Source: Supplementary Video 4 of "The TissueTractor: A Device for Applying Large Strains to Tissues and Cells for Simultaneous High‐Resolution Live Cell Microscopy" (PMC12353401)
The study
The authors built a microscope-stage device that pulls on an elastic PDMS sheet held in a thin plastic cassette, so that living tissues or cells attached to the sheet can be strained while they are imaged. They test it with Xenopus laevis embryonic tissue and with two cultured cell types.

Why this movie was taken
It is a low-magnification test of the device with live tissue. Two stage 13 Xenopus laevis animal cap (ectoderm) explants, one above the other in a single panel, are attached to fibronectin-coated PDMS. The device is designed to pull along one axis, the x-axis, moving both cassette ends apart. Inverted brightfield microscope, 2.5x objective, greyscale; no fluorescent marker is stated for this movie. One image every 18 s for 87 min; clock in min:sec. Scale bar 200 µm.

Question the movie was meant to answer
How do whole explants attached to the sheet behave, in shape, position and integrity, while the device is operated?

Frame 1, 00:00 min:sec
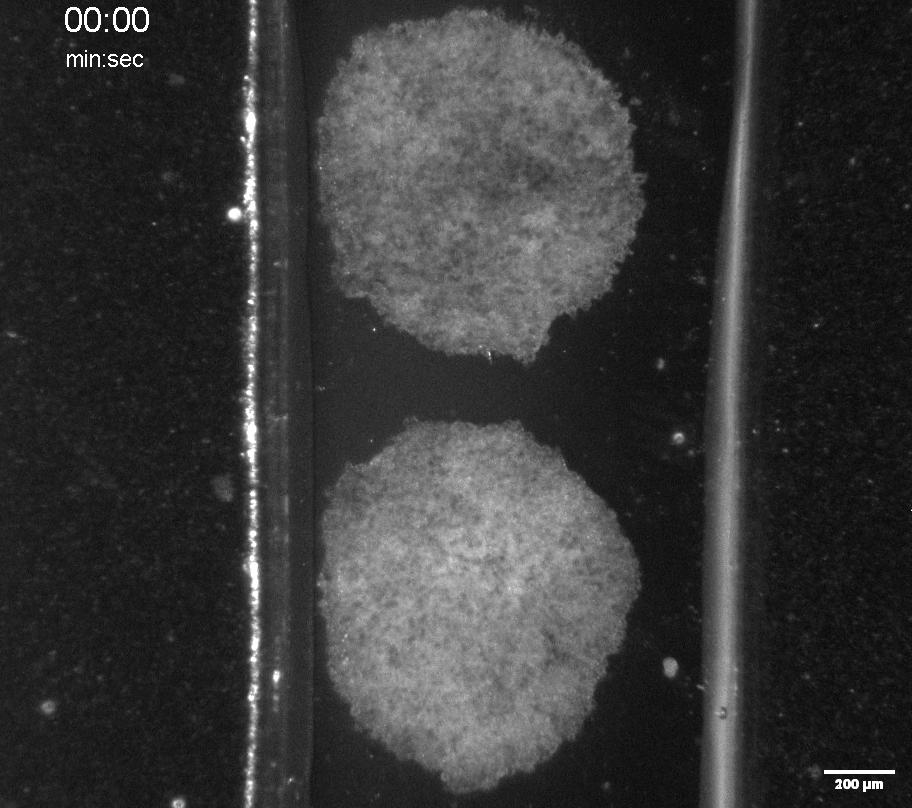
Each explant is a sheet of embryonic ectoderm, a living composite that can bear load. At this stage, an outer epithelium joined by tight and adherens junctions normally covers deep cells, which bind fibronectin through integrins. Cadherin junctions link the cells' actomyosin networks, so tension can pass from cell to cell; yolk-filled cytoplasm makes the cells soft and viscous as well as elastic. Here the deep cells are probably the ones gripping the coated PDMS, so pulling the sheet should load the tissue from below through these adhesions. The experiment asks whether the explants lengthen with the sheet, slip, peel or tear, and whether their cells later relax, contract or crawl.

At the start, both explants are intact, broad and nearly round, about 0.9 mm across and 1 mm along the gap, with no strong elongation along the pulling axis. They lie in a strip between two long borders, probably the cassette edges, and their cells nearly reach one of them. Yolk and pigment probably give the tissue its mottled scatter. The margins are ragged at cell scale, as expected of spread, attached tissue, and the upper explant has a notch that probably dates from cutting or uneven spreading. One frame cannot show whether the sheet is already under tension.

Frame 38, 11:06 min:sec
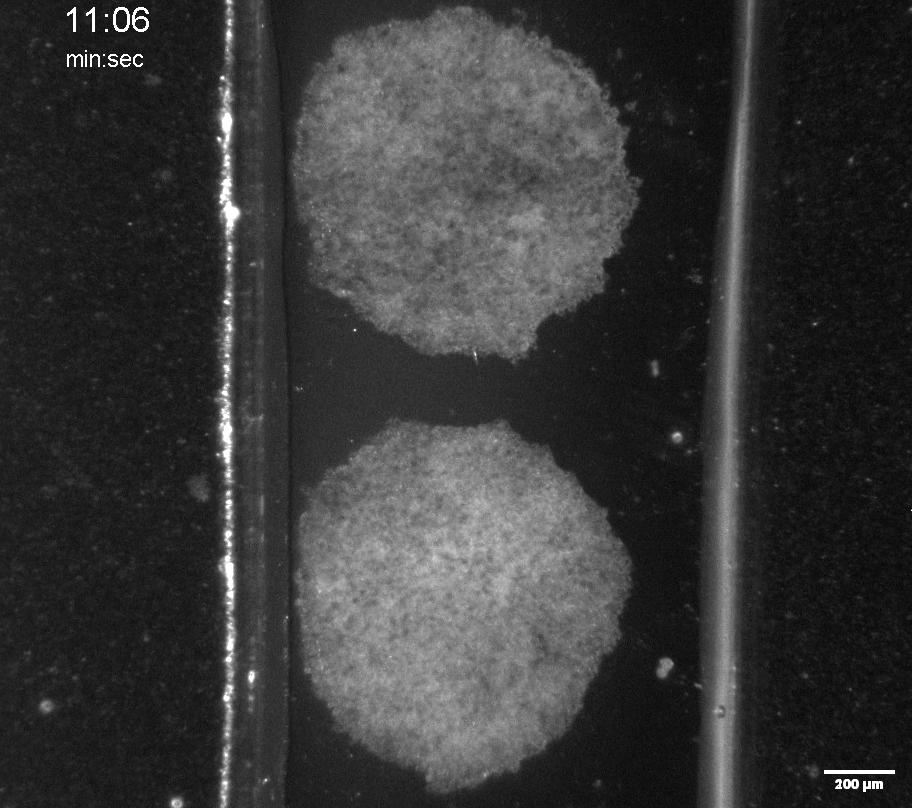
Both explants are now being stretched with the sheet: they lengthen by about 4-5% along the pulling axis, to just under 1 mm, while their size across it hardly changes. The gap between the borders opens by a similar fraction, supporting the idea that these are cassette edges. The stretch builds gradually, roughly half a percent per minute.

The tissue side nearest the receding border moves with it, the far side moves much less, and specks on the sheet show the same graded displacement. The basal adhesions therefore seem to be holding, with no visible slip, peeling or tearing. Active spreading alone would probably push the margins out in all directions, so this one-axis change is better explained by passive stretch. The upper explant's notch persists without spreading into a tear.

Cells are probably elongating slightly while their junctions carry the load, and this slow rate may let cortical actomyosin partly relax, but neither can be resolved here.

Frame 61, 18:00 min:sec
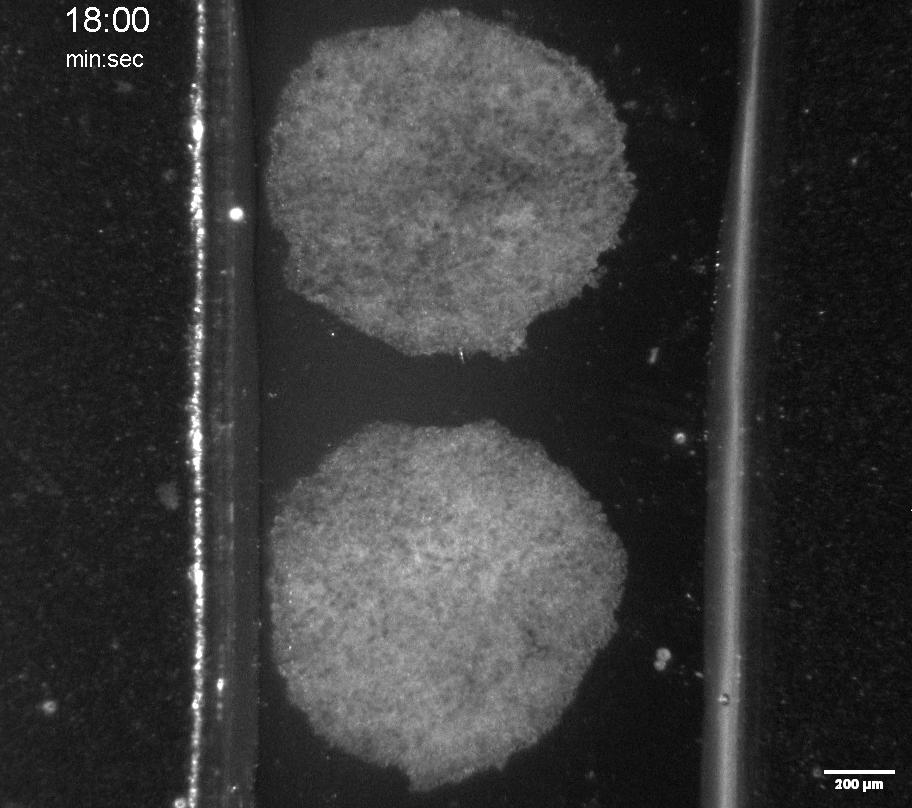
The explants take up strain at about twice the earlier rate, each lengthening by roughly another 7% along the pulling axis at a near-steady 1% per minute. The upper explant now exceeds 1 mm and is slightly longer along the pull than across it. The borders separate by a similar fraction, about 7-8%.

Tissue displacement is graded: cells at the leading margin move with the receding border, mid-tissue patches move less, and the trailing margin barely shifts along the pull. The two ends also slide 10-20 µm in opposite directions along the gap, and specks on the sheet do the same, so the cells now carry shear of nearly 5% as well as stretch. This close match in both modes strengthens the case for adhesions that carry the cells along. Neither explant visibly peels or tears, and the notch does not propagate.

The explants narrow by only about 1%, probably because the cassette restrains the sheet's sideways contraction. Their area therefore grows by about 6%, so if volume is conserved the cell layers must be thinning.

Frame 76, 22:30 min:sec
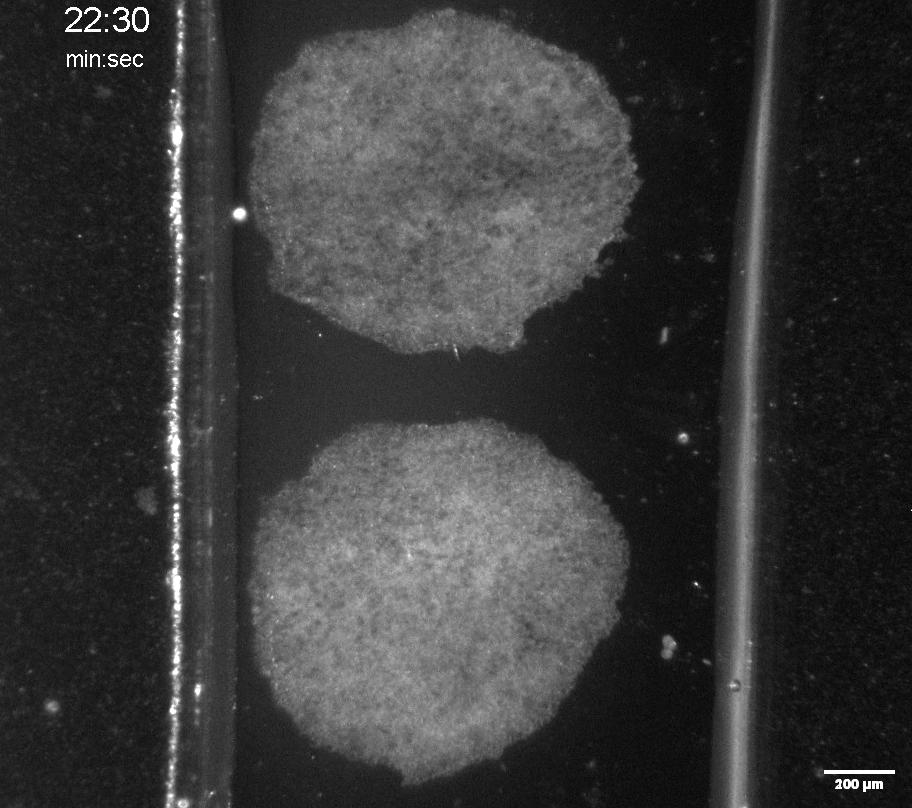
Both explants are still lengthening with the sheet, by about another 6% along the pulling axis in 4.5 minutes, slightly faster than before. The lower one has joined the upper in being longer along the pull than across it. Total stretch since the start is now nearly 20%, yet width has fallen only about 1% here, so the tissue area is still growing and the layers are probably still thinning.

Cells near the closer border travel about 50 µm with it, while those on the opposite side shift by 10 µm or less along the pull. Far-side cells also slide about 20 µm along the gap with the sheet specks there, so shear is still being added at roughly half the rate of stretch.

From about 20 minutes a small rounded hollow opens in the upper explant's ragged far margin. A rounded, cell-sized body is left just outside it and keeps station with a neighbouring speck, so it is probably an edge cell that stayed on the sheet when its contacts with the tissue gave way. The gap does not run inward. Elsewhere no peeling or tearing is visible, suggesting that adhesions and junctions still bear the load. Individual cells inside the tissue remain unresolved, so elongation cannot be separated from rearrangement.

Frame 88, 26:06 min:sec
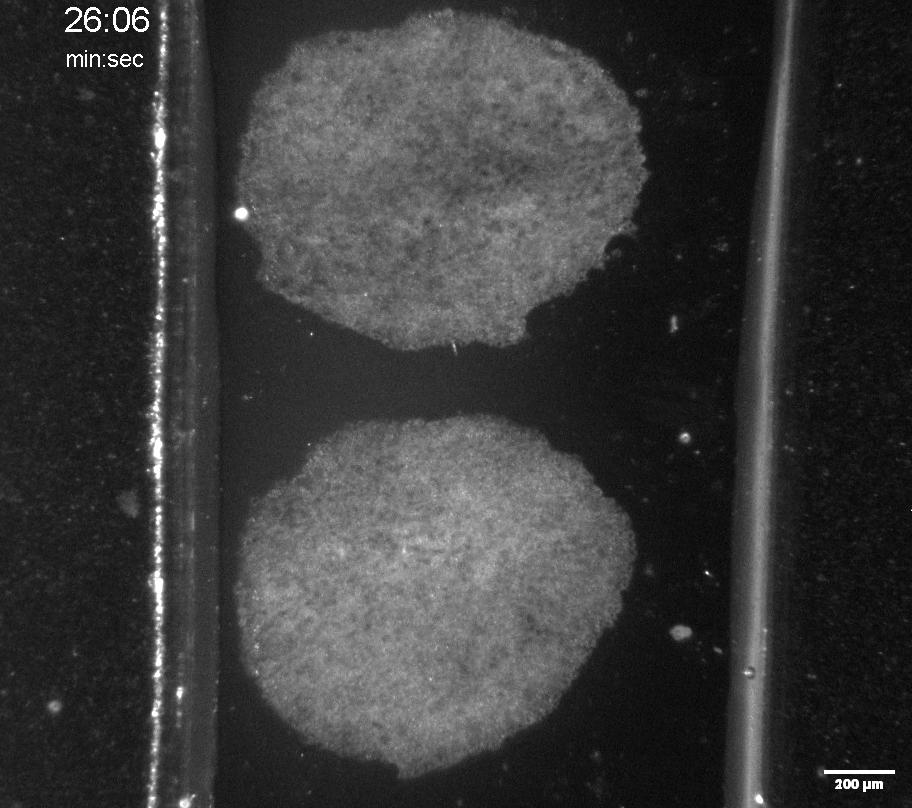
Both explants keep lengthening with the sheet, by about 5% along the pull in 3.6 minutes, a slightly faster rate than before (about 1.5% per minute). Total stretch is near 25%, and the upper explant is now about 1.17 mm long. Sheet specks separate by a similar 5-6%, so the cells' basal adhesions still appear to transmit the strain with little slip. Width falls by about 1%, so area is still growing and thinning remains likely.

The pull on the tissue is now more balanced: the near margin moves about 35 µm and the far margin about 20 µm the other way. Far-side cells also drift another 20 µm or so along the gap with the sheet, so shear keeps building.

The rounded hollow in the upper explant's far margin deepens, with the cell-sized body still sitting in its mouth. The edge cells beside it have probably retracted or lost more contacts, but the gap stays about a cell or two deep. The older notch does not lengthen, and both sheets otherwise stay intact, so junctions are probably still sharing the load.

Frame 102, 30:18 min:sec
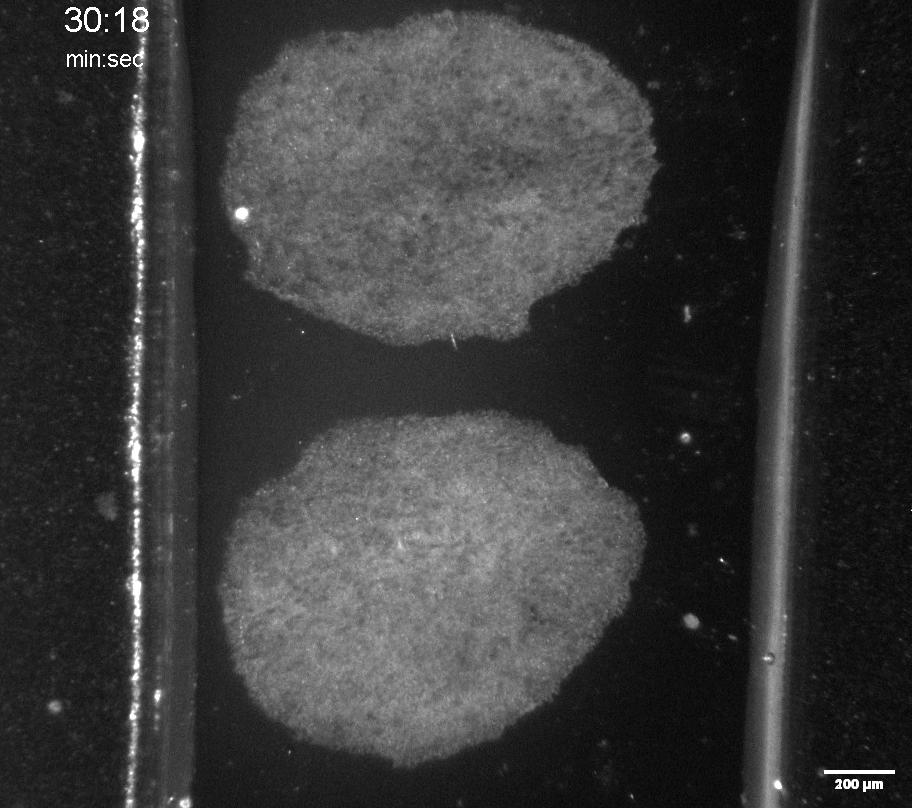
Both explants are still being drawn out with the sheet, each lengthening by another 6-7% along the pull at a near-steady 1.6% per minute. The upper explant now spans about 1.23 mm, bringing total stretch to roughly one third. Sheet specks on either side separate by a similar 6%, so integrin adhesions on the fibronectin still seem to carry the strain with little slip. Both explants narrow by only about 1.5%, so area keeps growing and further thinning is likely.

The near margin moves about 50 µm and the far margin nearly 30 µm the other way, while far-side cells drift further along the gap, adding slight shear. The bright particle at the upper explant's edge stays put as tissue passes it, so it is not attached to the cells and does not indicate slip.

The small hollow in the far margin becomes shallower, probably because stretch flattens it, though cells could be respreading. It does not become a tear, and the notch does not deepen, so junctional cohesion appears to be holding.

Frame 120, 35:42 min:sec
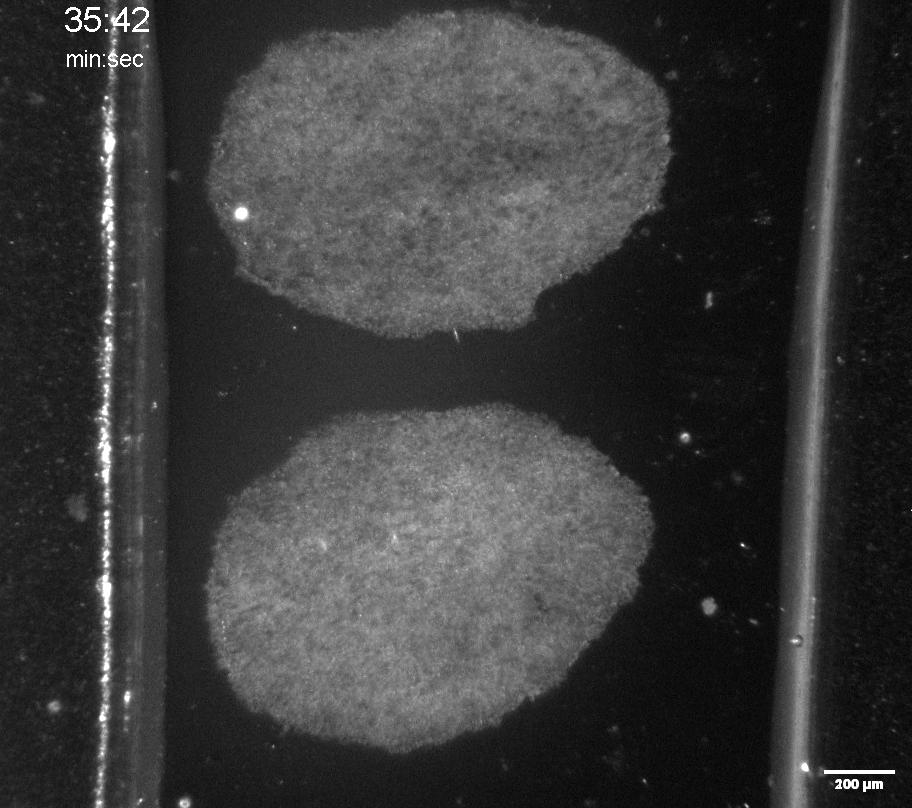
Both explants are still being carried outward with the sheet, but lengthen more slowly, by about 6-7% along the pull in 5.4 minutes (just over 1% per minute). The upper explant now spans about 1.3 mm, bringing total stretch to roughly 40%. The pull is nearly symmetric, with the margins moving about 25-40 µm in opposite directions. Far-side cells slide another 30 µm along the gap, so both explants now lie slightly tilted to the pull.

Patches inside the tissue separate by nearly as much as specks on the sheet alongside, about 7%, so adhesion still couples cells to sheet. The borders open by about 10%, because the bare sheet near the cassette edges stretches more than the middle of the strip. Edge cells at the lower explant's far margin fall behind the sheet by only about 10 µm, so any slip or contractile pull-back is small.

Both narrow by 2-3%, more than the roughly 1% seen in the sheet, though area still grows and thinning remains likely. The far-margin hollow has nearly smoothed out, leaving the separated body outside it, and the notch does not advance. Cohesion therefore appears to survive this strain, probably through cadherin junctions and the actomyosin linked to them.

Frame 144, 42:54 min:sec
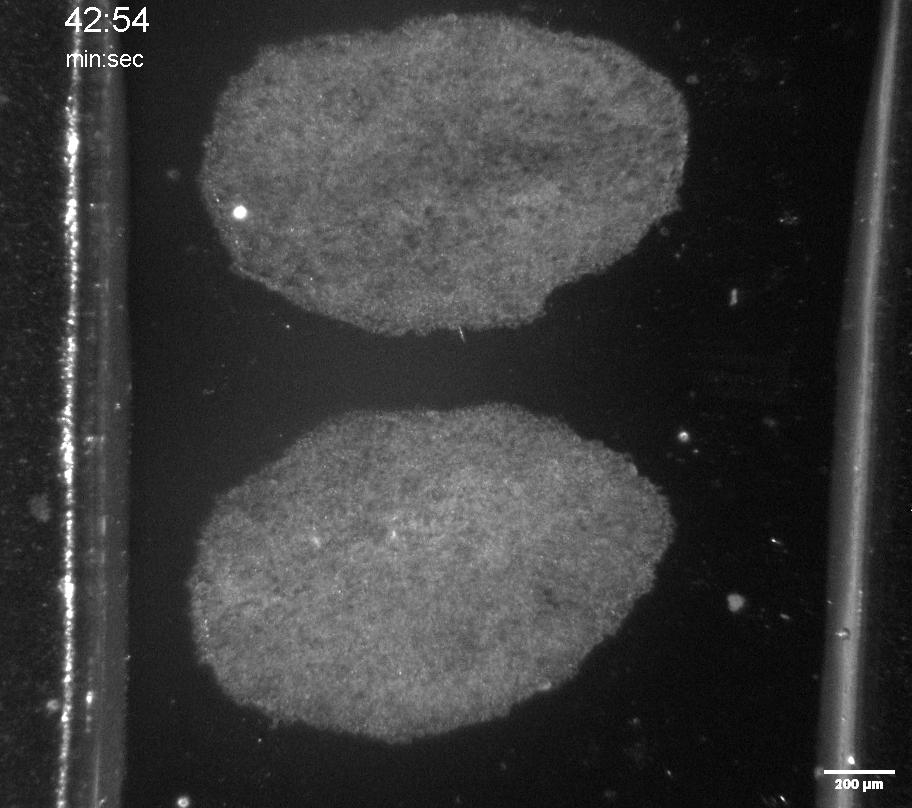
Both explants are still being lengthened with the sheet, but more slowly, at about 1% per minute or slightly less. The upper one gains 5-6% and the lower 7-8%, bringing them to 1.33-1.37 mm and total stretch close to one half. Specks between them separate by about 7% while the borders open by about 13%, so the bare sheet near the cassette edges takes most of the extra strain.

The lower explant keeps up with the local sheet, but the upper one begins to lag: its near end falls about 10 µm behind specks beside it. Its cells may be slipping, remodelling their adhesions or pulling back by actomyosin contraction; the movie cannot say which. Width falls by 2-3%, so area still grows and thinning remains likely. The notch does not advance and no tear opens, so cell-cell cohesion appears to hold.

Beyond the lower explant's far margin, a small clump, probably loose cells, rides with the sheet. It loosens into about three rounded lobes near 38-39 minutes, then draws together again within a few minutes. Cells may be weakening and remaking contacts; division or blebbing cannot be excluded.

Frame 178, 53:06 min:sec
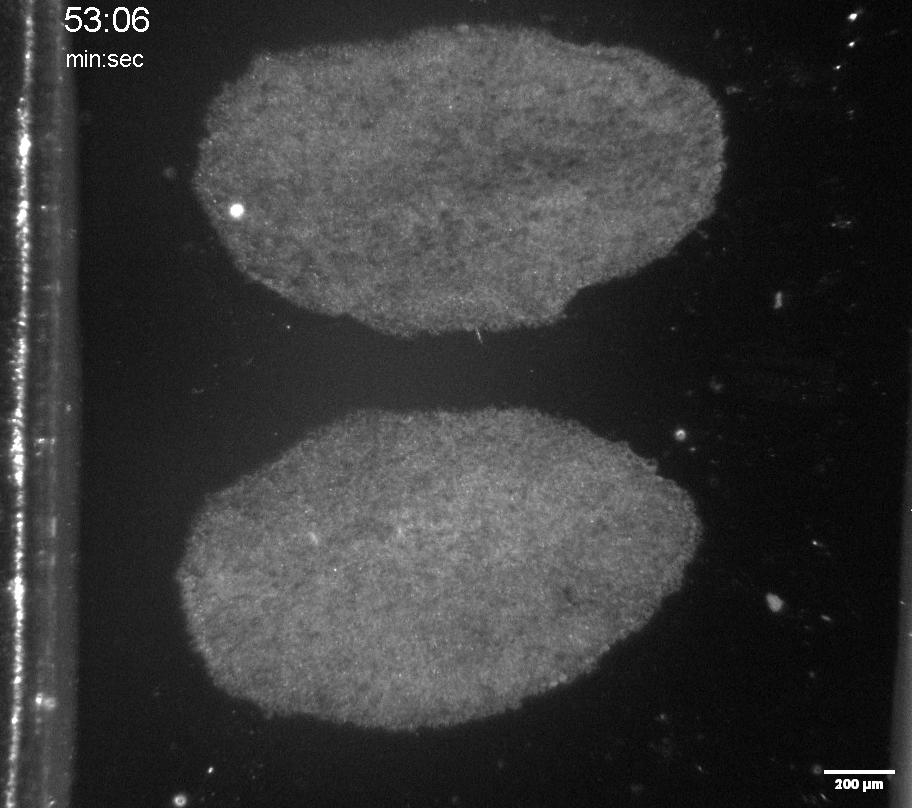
Both explants keep lengthening with the sheet, by another 8-9% along the pull at a steady 0.8-0.9% per minute. Each is now about 1.5 mm long, with total stretch near 60%. Nearby sheet specks separate by about 9%, and patches inside the lower explant by a similar amount, so strain is reaching the interior and integrin adhesions are probably still holding. The far margins move about 80-105 µm, the near ones only 20-35 µm.

Width falls by 3-4% while area still grows, so the cell layers are probably still thinning. The notch is drawn out and shallower rather than tearing. A few cells stand out at the lower explant's far margin, perhaps rounding up as edge contacts loosen; the gap beside them does not run inward.

The loose clump again separates into lobes and closes up, twice about five minutes apart. This repeated reversal argues against division and suits changing contacts or large blebs; isolated amphibian gastrula cells are known to bleb in rotating waves.

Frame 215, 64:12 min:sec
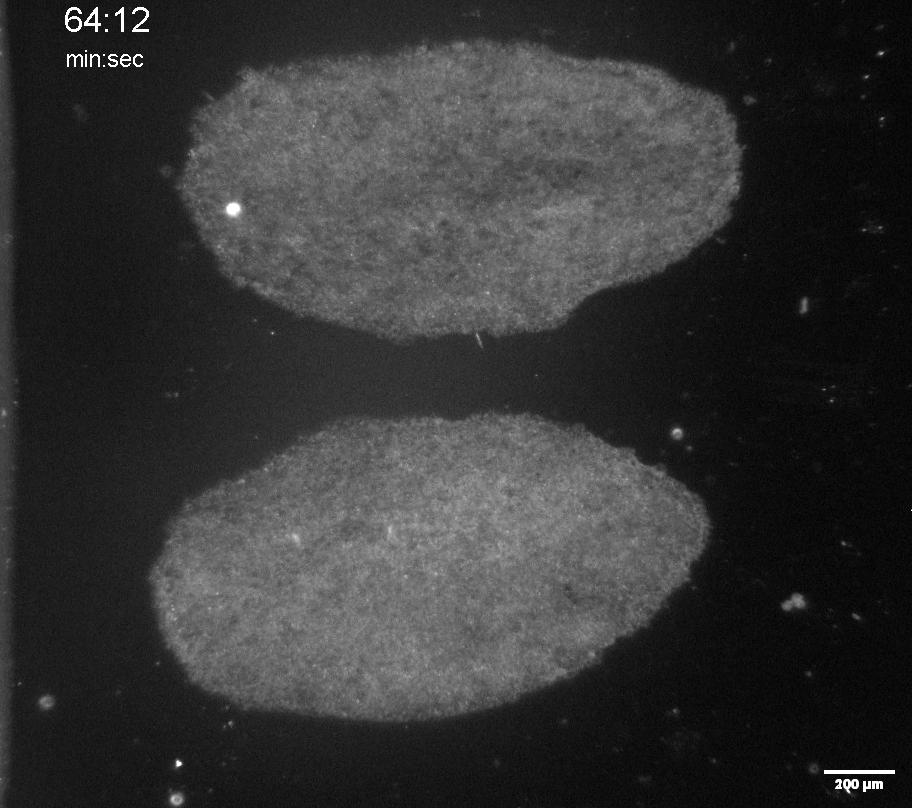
Both explants keep lengthening with the sheet, but more slowly, by 6-7% along the pull at about 0.6% per minute. Each is now nearly 1.6 mm long, bringing total stretch to 70-75%. Specks beside and between them separate by 8-9%, so both explants now lag the sheet slightly. The upper one's near flank falls about 10 µm behind specks next to it. The tissue is probably too soft to hold the sheet back, so the shortfall points to slip, adhesion turnover or contraction by the cells.

The pull changes sides: until about 59 minutes the far margins advance, then they stall along with their neighbouring specks while the near margins are drawn out. Stalling alongside the sheet suggests a change in loading rather than cell contraction.

The explants narrow by 4-5%, while specks draw together sideways by about 3%. Most of this is therefore probably passive, with a smaller part contributed by the tissue. Area rises only 2-3%, so further thinning should be small.

The notch flattens without tearing. A few cell-sized projections appear at the upper explant's near corner, perhaps marginal cells left gripping the sheet as the tissue lags. The loose clump spends most of the interval with one lobe standing apart.

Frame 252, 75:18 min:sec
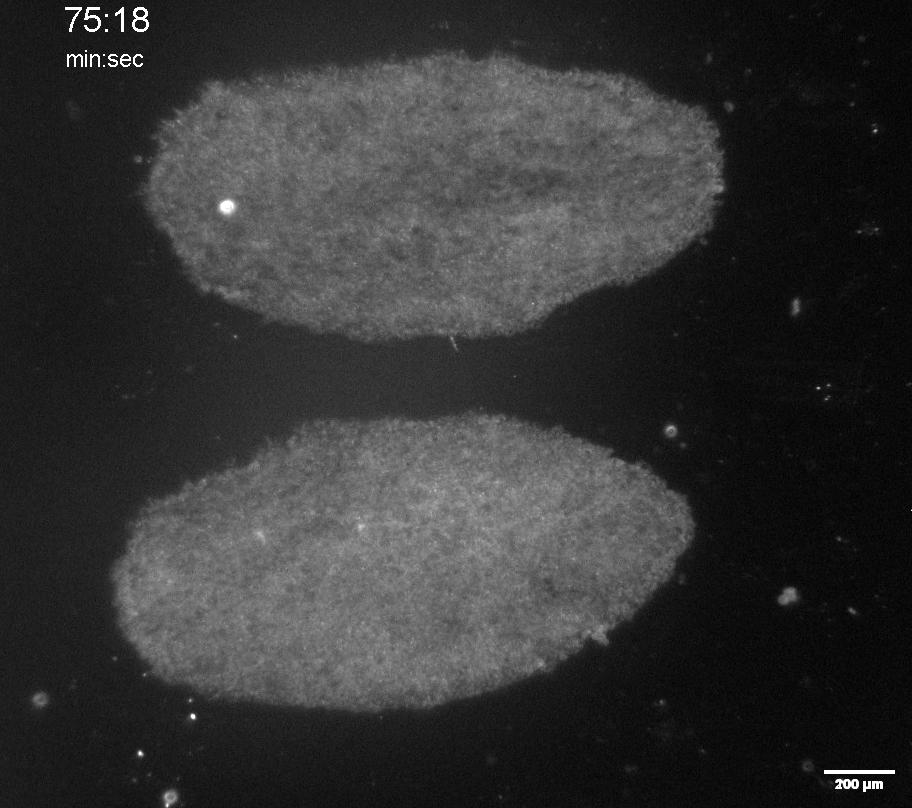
Both explants are still lengthening, but stretch is tapering: the upper gains about 3% and the lower about 4%, or 0.3-0.4% per minute, bringing total stretch to 75-85%. Specks between and beside them separate by 5-6%, so both explants now clearly lag the sheet. Patches inside show the same shortfall, only about 3% in the upper and 4-4.5% in the lower, so the lag is not confined to marginal cells.

Interior patches also draw together sideways by 4-5%, against about 3% for the sheet. The tissue is therefore lengthening less and narrowing more than its substrate, and its area has stopped growing. Active cortical contraction, turnover of integrin adhesions or viscous relaxation could each do this; none is reported directly. It argues against further thinning.

Both margins travel toward the near border, by about 100 and 45 µm; some 17 µm of this is field drift shared by unattached particles.

From about 70 minutes, a cell cluster protrudes from the lower explant's far margin, and its near flank grows more ragged. Edge cells may be rounding, blebbing or staying on the sheet as the tissue draws in, but no tear runs inward. The loose clump compacts by about 70 minutes, then puts out a lobe again near 74.

